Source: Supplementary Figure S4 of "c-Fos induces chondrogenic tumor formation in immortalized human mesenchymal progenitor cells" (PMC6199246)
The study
The authors use lentivirus to express the transcription factor c-Fos in immortalized human mesenchymal progenitor cells (3H cells, carrying hTERT and HPV-16 E6/E7) and compare them with cells given an empty vector, in culture and in mice.

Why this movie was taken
It is part of the tests of cell behaviour, here random motility of single cells seeded at low density, with no directional stimulus described. Two fields are shown side by side, one per condition: empty-vector cells (3H-Ø) and c-Fos cells (3H-Fos). The panels carry no labels; left is probably 3H-Ø and right 3H-Fos, but this is not stated. The images are greyscale and look like transmitted light, with no fluorescent marker evident. Coloured lines appear to be the tracks of individual followed cells; the colours seem only to tell tracks apart. The panels differ in background brightness. The printed clock runs from 0 to about 17 h over 52 frames, roughly 20 min apart. Scale bar 250 µm.

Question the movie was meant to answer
How do individual cells in each of the two conditions move over 17 hours, and does their movement differ?

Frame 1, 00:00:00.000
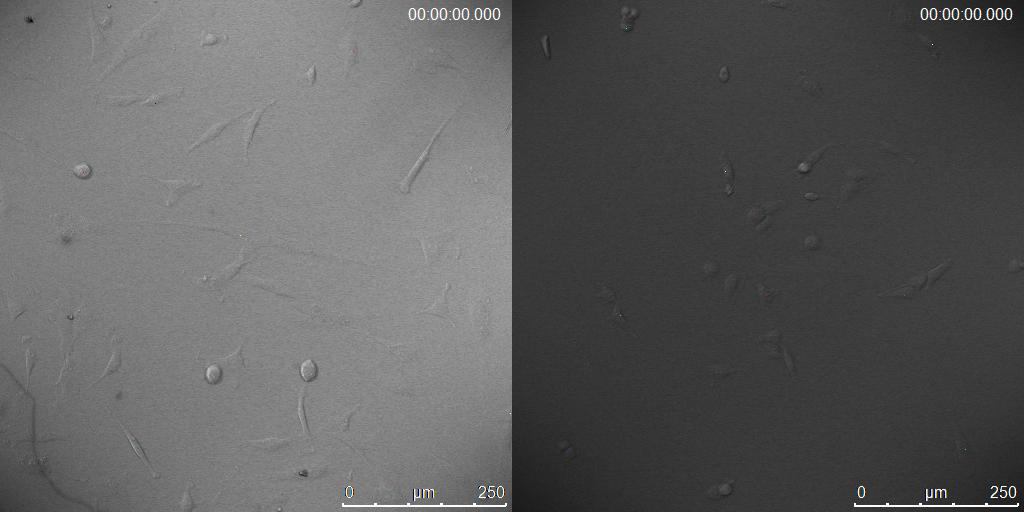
Mesenchymal progenitors crawl as single cells: actin polymerization pushes out a leading edge, integrin adhesions grip the substrate, and myosin II contraction pulls the body forward and peels off the tail. With no directional cue described, each cell must polarize on its own, so its path reflects its speed and how long it keeps one front. c-Fos pairs with Jun proteins to form AP-1, which in other cells controls genes for adhesion, cytoskeleton and matrix proteases. The experiment asks whether forced c-Fos changes this migration in cells already immortalized by hTERT and E6/E7.

At time zero the cells are attached and sparse, with room to move. In the left field, probably the empty-vector cells, most are spread and spindle-shaped, some with long, thin processes, as is typical of mesenchymal cells. A few are round and refractile, either preparing to divide or weakly attached; one frame cannot tell. In the right field, probably 3H-Fos, many cells look shorter and more compact, though one sends a long curved process toward a faint spindle and a few other spindles are present. Weaker adhesion or spreading could explain this, but the dim contrast may hide thin lamellae. Tracking has barely begun, so shape says nothing yet about speed.

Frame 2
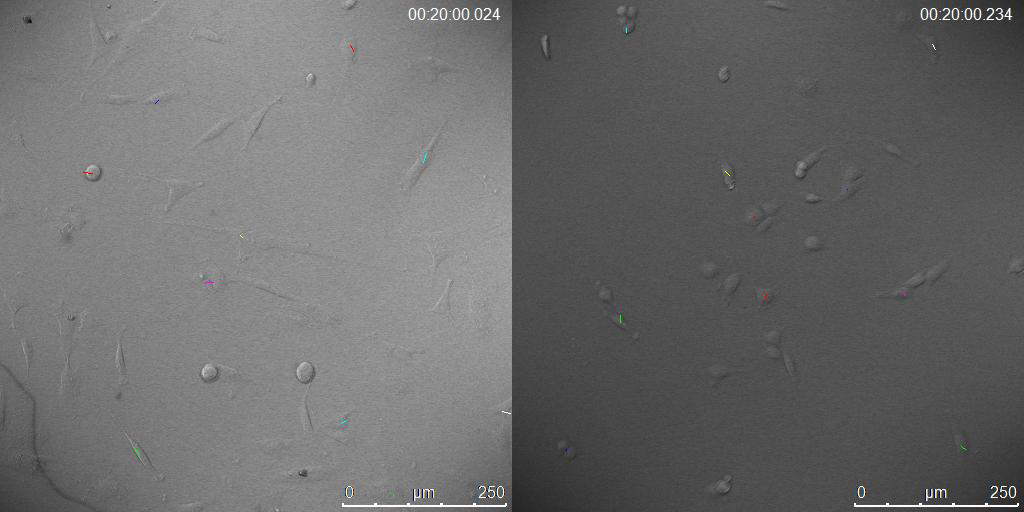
Over 20 minutes the followed cells in both fields make only short moves, mostly around 10 µm or less, so no difference in motility has emerged. At this scale a productive crawl cannot be told from a body shifting as protrusions extend and retract. In the left field, one long spindle is becoming more polarized: its broad end fans out while the thin process at its other end draws in, as expected if actin-driven spreading and myosin-driven retraction take opposite ends of the cell. A round tracked cell shifts roughly 10–15 µm with no visible leading edge; it may be rounded for mitosis or only loosely attached, and is probably drifting rather than crawling.

In the right field, the refractile rounded cell now has two lobes. Cytokinesis is a reasonable guess, but blebbing or an overlapping neighbour could look the same. The long curved process beside it leads to a distinct spindle body, so it may link or touch a second cell. Many cells remain compact in this brighter image, modestly supporting limited spreading.

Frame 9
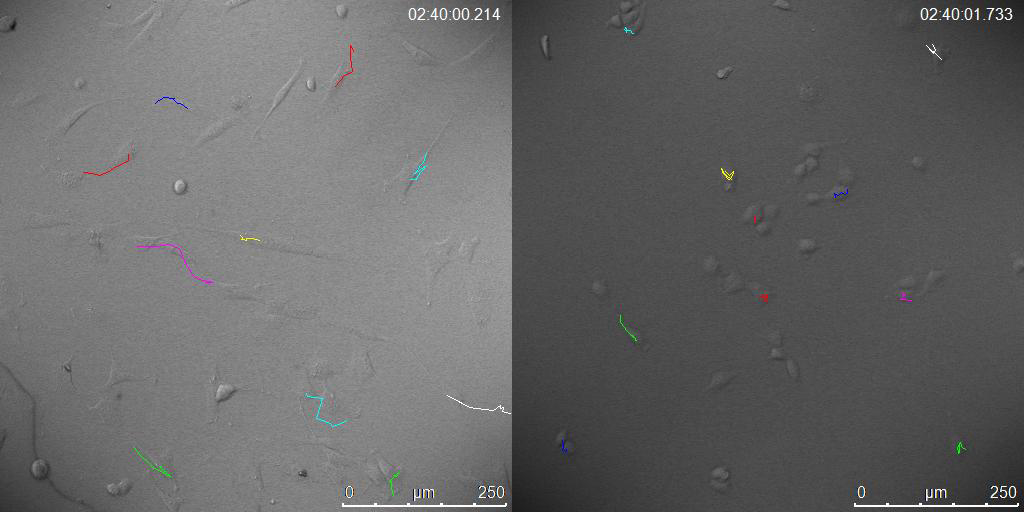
The left-field cells, probably empty vector, now travel away from where they started, while most followed right-field cells, probably 3H-Fos, stay near home. One left cell covers roughly 140 µm of path, mostly after 1 h 20 min, turning as it reaches a long thin cell, which may guide it or deflect it. Sustained travel needs one front to dominate while the rear detaches. Not all left cells manage this: a long spindle shuttles along its own axis, and another barely moves. On the right, the farthest gets about 45 µm, and most jitter within 30 µm, as if fronts form but do not persist, or adhesions hold or slip. The gap is early and based on few cells.

Cells divide in both fields. On the left, several round cells, including the tracked one, split into two and flatten within about 20–40 minutes, and a triangular cell retracts and rounds up, probably entering mitosis. On the right, the two-lobed refractile cell parts into two bodies by 1:00–1:20 that stay separate and lose their bright, rounded look, so it most likely completed division. Its daughters remain side by side, an early sign that these cells cycle without moving apart.

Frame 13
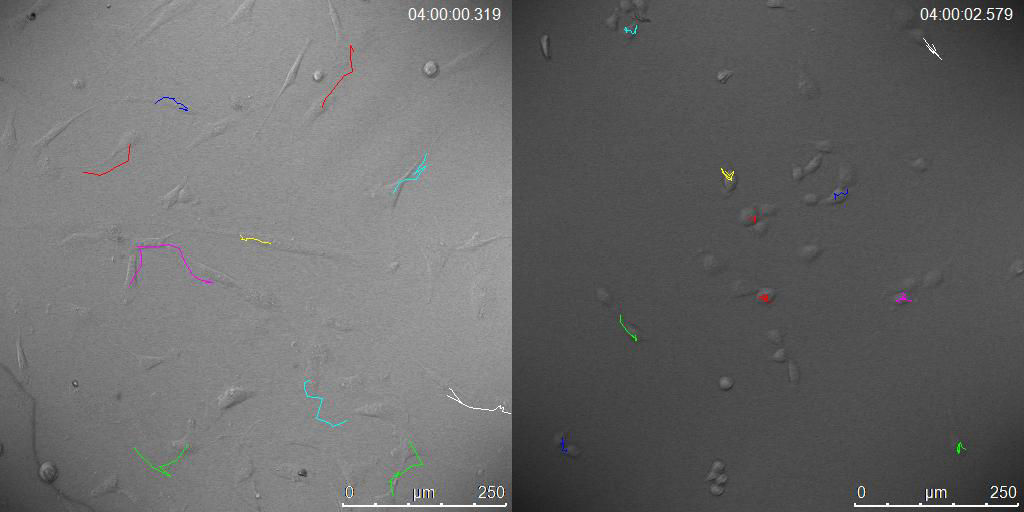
The left-field cells, probably empty vector, keep crawling and re-polarizing, so random motility here looks like runs broken by turns. The fastest cell, after meeting the long thin cell, turns about 90 degrees and travels roughly 60 µm. A neighbour reverses sharply. The spindle that had been shuttling now makes headway: a broad lamella fans out at one end by 3:20 and the body follows, drawn into a thin tail. By 4:00 that front has split into two narrow arms, perhaps competing protrusions, which would set up the next turn.

The followed right-field cells, probably 3H-Fos, add little net displacement. Nearby untracked cells change shape and rearrange, so the cytoskeleton is active without sustained translocation.

The triangular left cell divides: two round bodies appear at 3:00 and flatten by 3:20. A second left cell, round since 1:40, is a re-spreading pair by 3:40, and another left spindle has rounded up. On the right, a flat cell rounds up by 3:40, probably for mitosis, and at the field's edge a round body appears to split in two at 4:00. With the earlier division there, low motility need not mean poor health.

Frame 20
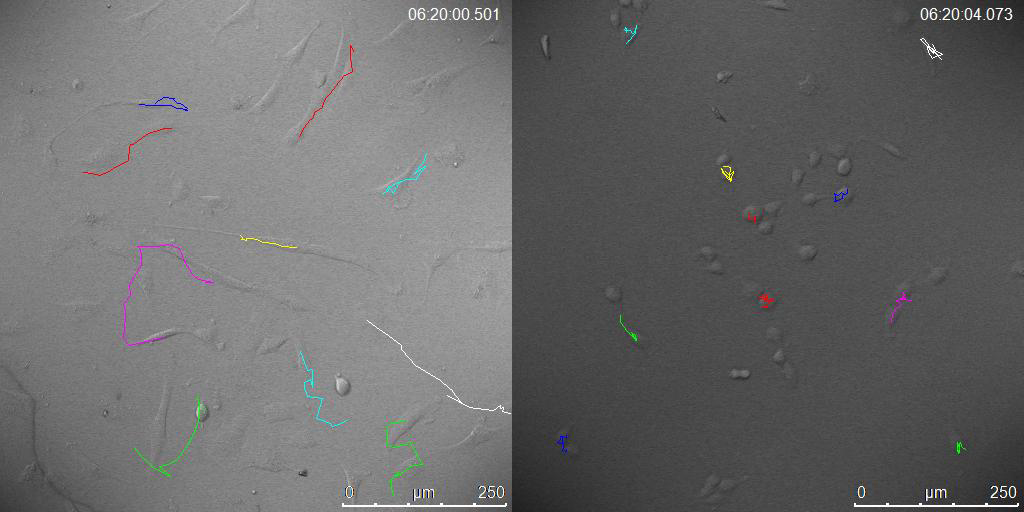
The left-field cells, probably empty vector, keep one front for hours, which turns protrusion into distance. One travels roughly 150 µm on a nearly straight course, another extends its run by about 55 µm behind a leading lamella, and the long thin cell's body slides some 40 µm along its own axis. The forked spindle stays on its axis, so my expected turn did not come. The fastest cell's final jump, about 60 µm in 20 minutes, begins where it meets the tip of another spindle. Both cells can still be seen afterwards, in the same order, so it probably ran along that neighbour, though the track could have switched cells.

Migration also yields to mitosis: one tracked left cell travels, stops and rounds up by 6:00.

Most followed right-field cells, probably 3H-Fos, still circle or jitter near home; one reaches about 40 µm. They are clearly cycling: a flat cell is round by 5:00 and two-lobed by 5:40. The cell that rounded at 3:40 stays round until 6:00 and is a doublet only at 6:20, perhaps delayed in mitosis. The low displacement therefore looks like weak persistence or traction rather than arrest.

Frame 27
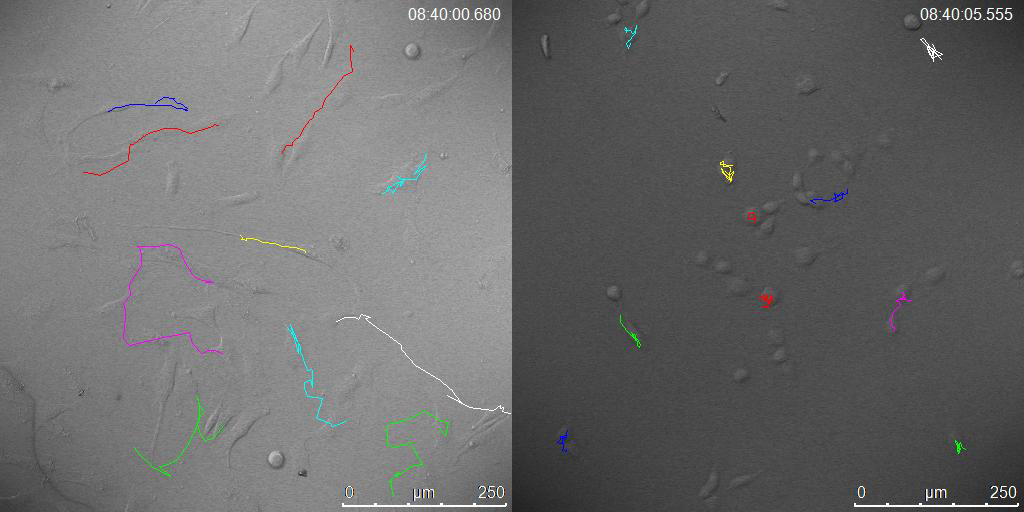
The left-field cells, probably empty vector, move in bouts: persistent crawling gives way to pauses, turns and mitosis. One cell crawls steadily for about 70 µm. The cell that went nearly straight stalls for over an hour, then sets off about 40 µm on a new heading, as if its old front collapsed and another won. The long spindle advances, then reverses along its axis. The tracked cell that rounded up stays round until 7:20, shows two bodies at 7:40 and is a pair of slender, flattened cells by 8:00–8:20, so its daughters re-adhere quickly. Two other cells are now round.

Most followed right-field cells, probably 3H-Fos, gain almost no ground. The one apparent move, about 40 µm, is made by a cell that has rounded up: a neighbour's thin process reaches it, and between 7:00 and 8:20 it slides against that neighbour without visible cleavage, then flattens beside it. It was probably pulled rather than crawling. A nearby round cell becomes a doublet by 7:20 and flattens by 8:00, so division and re-spreading continue despite poor translocation. The earlier doublet now looks like one body, so its division may have failed. Another cell, flat at 7:00, rounds up by 8:20.

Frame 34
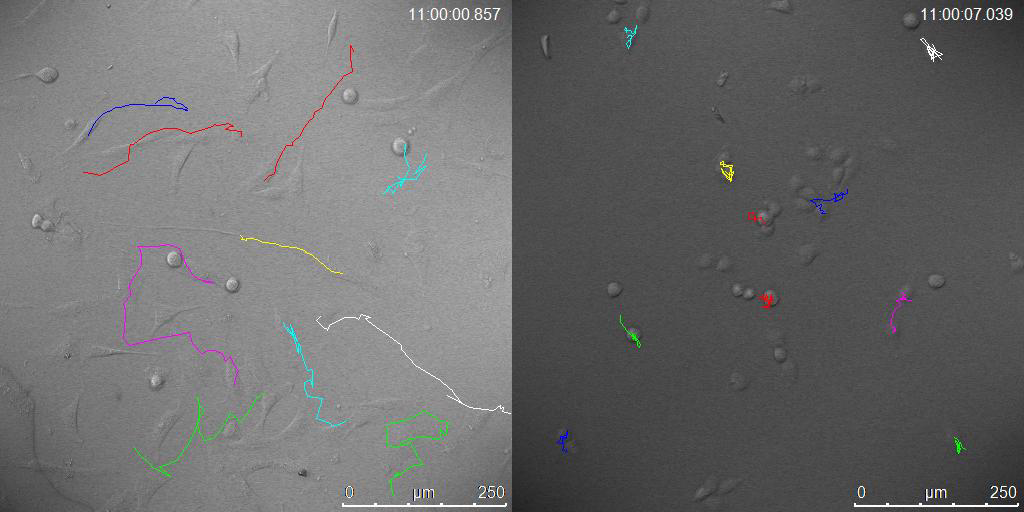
The left-field cells, probably empty vector, keep splitting their time between crawling and division. The long thin cell pauses until about 10:00, then slides on, gaining roughly 60 µm over the interval, as if its front had to re-engage before the rear released. One neighbour zigzags about 80 µm, while others turn or stall. The cell that shuttled along its axis moves off it and is round by 10:40, presumably giving up its adhesions for mitosis. A cell beside the zigzagging one rounds at 9:00, splits by 9:40 and is spread again at 10:00. Near the top, another rounds at 9:00 and becomes a doublet by 10:20. Several more are round at 11:00.

Most followed right-field cells, probably 3H-Fos, still add almost nothing; the largest shift is about 20 µm, and one of them rounds up at 10:20. One untracked cell rounds, splits by 10:00 and flattens by 11:00, and another becomes a doublet by 11:00. Their continued division further weakens general arrest as the explanation. The cell that rounded by 8:20 stays round throughout; having been flat before, it is more likely delayed in mitosis or dying than never attached.

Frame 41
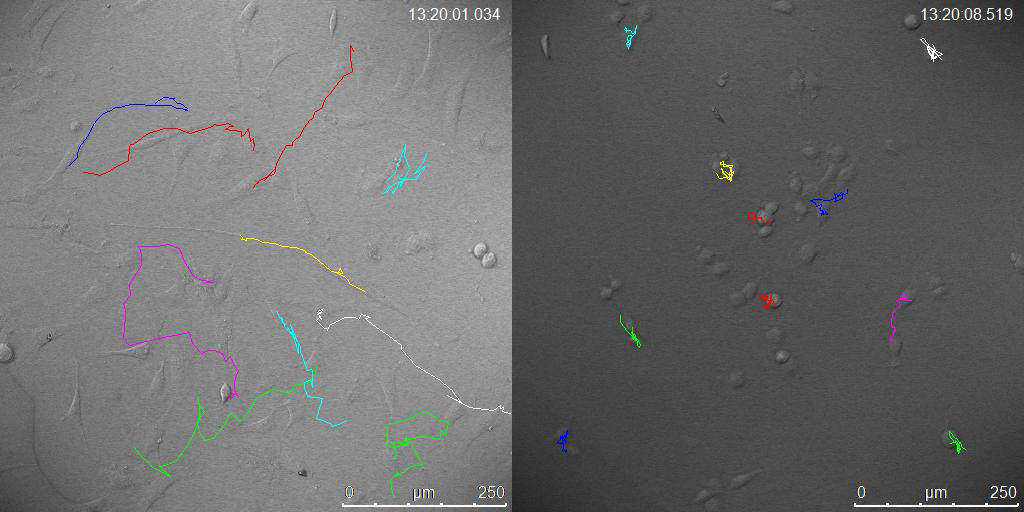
The left-field cells, probably empty vector, complete a burst of divisions and return to the substrate. One round cell becomes a pair at 11:20 and flattens by 11:40, so integrin adhesions and spreading probably recover within about 20 minutes of cleavage. The tracked cell that rounded after leaving its axis stays round through 11:40, looks lobed at 12:00 and is flat by 12:40, supporting the mitosis reading. Another appears as a fresh pair at 13:20. The cell with the longest winding path has contracted into a compact, refractile spindle, perhaps preparing to divide.

Crawling continues between divisions: one left cell covers roughly 90 µm, and two others add about 45–55 µm, mostly after 12:00.

Followed right-field cells, probably 3H-Fos, still jitter in place, yet they divide too: the one that rounded at 10:20 appears as two bodies at 12:00. Two untracked round cells there become pairs by 12:40, one already flattening by 13:20. These cells divide and re-spread, so the deficit still points to converting protrusion into sustained travel, though the movie cannot separate weak polarity from poor traction.

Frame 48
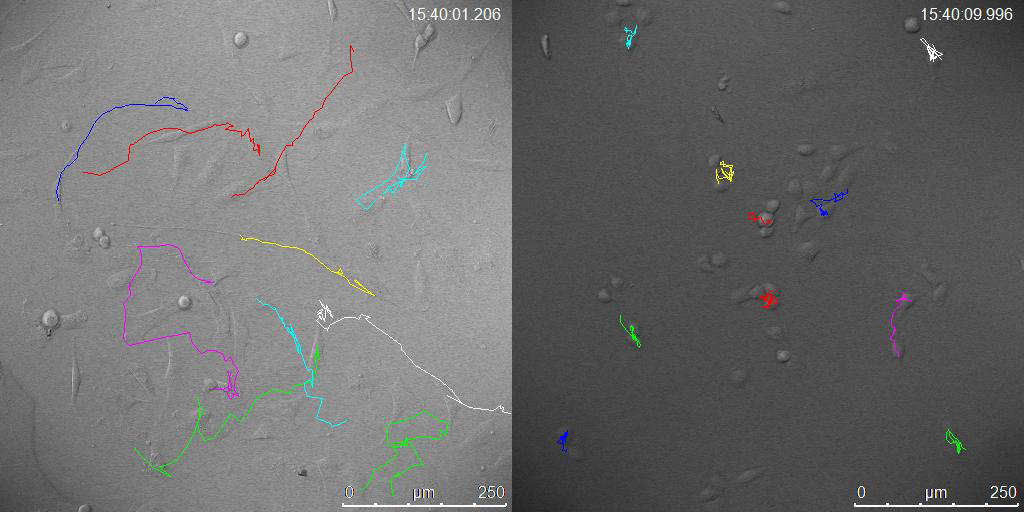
The left-field cells, probably empty vector, still divide and migrate after 15 hours, so their advantage in displacement is not just an early burst. The fresh pair flattens by 13:40 and its cells spread and elongate by 14:00, again showing fast recovery of adhesion. The winding-path cell is round by 13:40, remains largely round through 15:20 and begins to flatten by 15:40, probably leaving mitosis, though cleavage is not clear. Another cell is round by 15:00 and a doublet by 15:40. Not all are so quick: one near the top is round from 14:00 and another from 14:20, and both are still round at 15:40.

Several neighbours crawl 35–60 µm. A cell that had long stayed near home makes an excursion of about 45 µm, then turns back. Others jitter or briefly reverse, so persistence varies even here.

Followed right-field cells, probably 3H-Fos, remain nearly in place; the best advances roughly 25 µm. One that had been round since about 11:00 turns two-lobed at 13:40 and flattens by 14:20 on the same spot, so even division does not carry it away. Untracked neighbours still rearrange, so shape change continues while sustained travel remains the missing step.

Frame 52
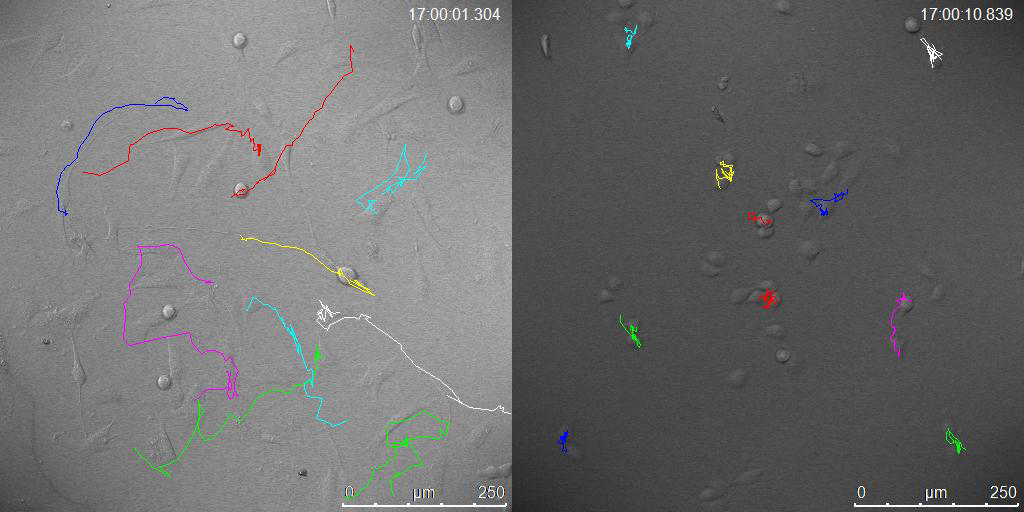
The left-field cells, probably empty vector, end the recording still switching between crawling and rounding for division. The doublet flattens by 16:00, and a large round cell beside a speck of debris re-spreads by 16:40, though I see no clear cleavage. Meanwhile the cell that had kept one long, nearly straight run since the first hours stops and rounds up from 16:00, an untracked neighbour is round by the same time, and another tracked cell pulls into a compact body by 17:00, probably entering mitosis. The two cells that rounded at about 14:00 are still round, so their mitosis may be slow or may have failed. Remaining movement is modest: one cell crawls roughly 20–25 µm, then stalls.

Followed right-field cells, probably 3H-Fos, gain essentially no ground, and the cell near the top that rounded by 8:20 has never split. Over 17 hours most of their paths stay within about 60 µm, while several left-field paths span 200–350 µm despite pauses for mitosis. If the panel assignment is right, forced c-Fos goes with greatly reduced random motility. Altered adhesion or unstable polarity through AP-1 targets is a plausible cause, but these two fields do not test it.

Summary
These progenitors migrate as single cells: a cell picks a front, actin pushes it out, adhesions hold it, and contraction pulls in the rear. Without a described cue, distance depends on how long one front lasts. The left-field cells, probably empty vector, had begun to travel by 02:40. By 06:20 one had run roughly 150 µm almost straight, while others turned, stalled or shuttled along their axis. Mitosis interrupted travel: cells rounded, divided and, in the clearest cases, flattened within about 20–40 minutes of cleavage (such as about 03:00–03:20 and 13:20–14:00). Some then crawled again. Moves and pauses alternated until 17:00, when one of the straightest runners was round.

The right-field cells, probably 3H-Fos, stayed compact and jittered near home. They still changed shape, and several rounded, became pairs and re-spread (from about 01:00, and around 07:20–08:00 and 10:00–11:00), including followed cells (about 12:00 and 13:40). They therefore looked active and cycling, but rarely turned shape change into lasting displacement.

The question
The movie answers this partly. The two fields differ clearly in movement: about ten cells are followed in each, and the gap is visible at 02:40, wide by 08:40 and kept at 13:20 and 17:00. Several left-field cells end roughly 220–330 µm from their start. Most right-field tracks stay within about 60 µm; the farthest reaches about 90 µm, mostly in slow steps. Left-field cells vary: some pause or reverse, and two end only about 65–115 µm from their start.

If left is 3H-Ø and right 3H-Fos, c-Fos goes with much less random motility. The panels are unlabelled, there is one field each, a few tracks may have switched cells, and no mechanism is tested. Slowing is not the obvious outcome: extra c-Jun, the usual AP-1 partner, raised motility in breast cancer cells (PMC1959235) and did not significantly change migration in cord mesenchymal cells (PMC7201444).

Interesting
First, right-field cells are shorter and more compact from the start, daughters stay side by side, and one rounded cell slides about 40 µm against a neighbour whose process had reached it (06:40–08:20). Spreading or front–rear polarity may be weak, or cell–cell adhesion stronger. I am fairly sure of the shape, though dim contrast may hide thin lamellae, and unsure of the cause. Staining actin, paxillin and cadherins, with traction measurements and AP-1 inhibition, would help.

Second, some cells stay round for hours, in both fields. The longest is on the right: a cell near the top is flat at 07:00, round by 08:20 and still round at 17:00. On the left, one stays round from about 12:00 to 16:20 and two from about 14:00 to the end. Mitotic delay or death seems likelier than poor initial attachment, at least where the cell had been flat before. I am unsure whether c-Fos has any part in it, since neighbours divide in both fields. A histone reporter with a viability dye would tell these apart.

Third, left-field cells often slide along their own axis, and some change course where they meet a neighbour. This could be contact guidance or contact inhibition of locomotion. Confidence is low because few encounters were seen. Scoring collisions at higher time resolution, and seeding on patterned lines, would test it.

